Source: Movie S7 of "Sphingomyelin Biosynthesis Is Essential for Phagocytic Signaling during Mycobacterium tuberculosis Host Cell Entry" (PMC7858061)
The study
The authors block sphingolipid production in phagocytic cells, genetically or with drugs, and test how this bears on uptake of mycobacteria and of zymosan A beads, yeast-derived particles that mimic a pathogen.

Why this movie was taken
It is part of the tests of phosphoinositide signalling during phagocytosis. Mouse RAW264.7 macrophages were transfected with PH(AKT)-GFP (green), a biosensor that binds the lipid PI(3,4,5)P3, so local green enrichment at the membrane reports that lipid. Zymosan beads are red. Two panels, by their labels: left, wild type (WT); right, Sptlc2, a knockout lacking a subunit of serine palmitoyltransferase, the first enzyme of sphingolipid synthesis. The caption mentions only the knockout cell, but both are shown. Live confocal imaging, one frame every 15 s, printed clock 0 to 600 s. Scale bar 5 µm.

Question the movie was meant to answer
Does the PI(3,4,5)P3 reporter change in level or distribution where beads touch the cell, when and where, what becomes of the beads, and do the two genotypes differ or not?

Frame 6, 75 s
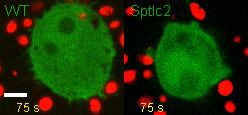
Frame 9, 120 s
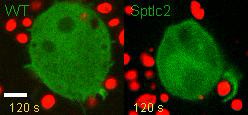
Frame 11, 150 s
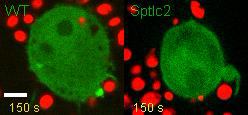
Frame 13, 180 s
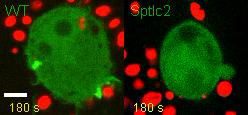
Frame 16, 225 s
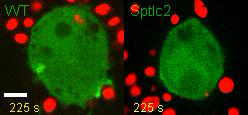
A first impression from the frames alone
Knockout cell extends more than halfway around a bead, then fully retracts. Seen: a thin arm passes the bead by 90 s, forms a modestly reporter-rich arc at 105 to 120 s, then shortens while its base swells into a rounded lobe. All of it is gone by 210 s, and the bead stays outside to 600 s. Inference: membrane reach and initial PI3-kinase activation can occur without Sptlc2, while something needed to hold or close the cup may be missing. The swelling base as the arm shortens suggests material flows back rather than the arm only leaving focus. WT cells also abort cups sometimes, so one event does not prove a genotype effect.

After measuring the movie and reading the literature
Knockout macrophage reaches around bead, then withdraws
In one movie, one macrophage unable to make sphingolipids pushed a thin arm more than halfway around one yeast-derived bead, as seen in a single focal plane, then lost it within about a minute and left the bead outside, an event the source paper already prints as stills of failed uptake.

One event, in one knockout cell: the reach around the large flank bead is real. At 90 s there is only a stub; by 105 s a thin arm has passed the bead's outer side, and at 120 s green covers about 280 degrees of the bead's surroundings, counting the cell body. The arm then shortens frame by frame, only a lobe remains at 180 s, and by 195 s the outer side is dark (0.19 of cytosol) and stays dark, with the bead still outside. Other in-focus beads did not change size and no frames repeat. There is no depth imaging, so full withdrawal in three dimensions is inferred.

Two parts of the first reading weaken under measurement. The reporter in the arm peaks at 1.3 times median cytosol, a level single cytosol pixels also reach, while the wild-type bead gives 2.6 to 3.0 and a closed ring. PI(3,4,5)P3 production in the arm is therefore not shown; a thick fold carrying cytosolic reporter would look similar. Nor does the swelling lobe show material flowing back: in-plane signal rose 43% as the lobe appeared, then halved in 15 s, and arm and lobe shrank together. The arm also stands off the bead. A sheet-like ruffle tilting through the focal plane fits as well or better.

Arms around zymosan appear in 3 of 4 knockout zymosan movies, but prompt withdrawal only in this one. In S5 a thin arc at 240-300 s becomes a broad lobe. In S6 an arm holds for over three minutes and its outcome is unresolved, which speaks against quick withdrawal as a rule.

The best account is an aborted engulfment or bead-following ruffle that did not close. Whether lipid loss caused it is untested: the paper counts about 40% failed zymosan uptake in knockout against 10% in wild type, and one event cannot be told from the wild-type minority. Two wild-type cups followed by eye both enclosed their beads, too few to compare.

The source paper already prints this event. Fig. 5F, lower row, shows the same bead with the arc, the shortened arm with lobe, and the arm gone, beside a plot with low knockout reporter. The text reports a near-complete failure to mobilise the reporter and, in the passages read, does not describe reach and withdrawal. Elsewhere, Sptlc2-null dendritic cells rarely complete cups, PI3K inhibition leaves shallow abortive cups, and Myo1e/f loss causes reversal. What remains is a description of one printed event, not a new finding.

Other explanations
1. A ruffle sweeping past the bead rather than a phagocytic cup (about 35%; overlaps the main reading, since a ruffle also withdraws). For: stand-off gap, broad lobe, rise then fall of in-plane signal; large repeated lobes in the S5 KO cell. Against: curvature follows the bead at 105-120 s. 
2. The arm left the focal plane instead of withdrawing (about 20%). For: in-plane signal not conserved, lobe vanishes between 180 and 195 s, bead itself narrows at 120-135 s, no z-stack. Against: stepwise shortening and no later green on the bead's outer side over 400 s. 
3. In-plane back-flow of the arm into the lobe (about 15%). Against: total rises before it falls, and lobe and arm shrink together after 135 s. 
4. Ordinary abort unrelated to genotype: not excluded; WT fails in about 10% of events. 
5. Panel-wide focus jump or repeated frames (<3%): checks speak against it.

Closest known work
Nearest: PMC7858061 itself (opened): same event printed in Fig. 5F and read as failed uptake; the wide reach followed by withdrawal is not described in the passages read. 
PMC4592247 (opened): Sptlc2-/- DC2.4 cells bind zymosan poorly and rarely complete a typical cup; same gene, other cell type; no advanced-then-lost cup in the passages read. 
PMC4634337 (opened): PI3K inhibition in RAW cells leaves shallow abortive cups on large particles; same signalling step, but arrested rather than far-reaching. 
PMC13142426 (opened, a check, preprint): Myo1e/f knockout RAW cells show stalling, reversal and repeated initiation and retraction of cups; same behaviour, other gene and target. 
PMC8585483 (opened): failed internalisation and sudden target release in RAW cells, depending on stiffness. 
Left as new: only a verbal description and timing of one event already in print.

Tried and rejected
Back-flow of arm into lobe: in-plane signal not conserved. Clear PI(3,4,5)P3 activation in the arm: only 1.3x cytosol, single cytosol pixels as bright. Panel-wide focus jump: other beads kept size. Repeated frames: none. WT counter-example of an equally advanced cup that aborts: none seen in two WT cups followed by eye (S7 and S5; both went on to enclose the bead), but 0 of 2 says nothing about a 10% rate. Second KO event in S7 (left flank, 435-600 s): bead leaves focus, unreadable. Not run: reporter ratio in the S5 and S6 arms (different sensors), and a systematic WT and KO cup count, which one cell per genotype per movie cannot give.

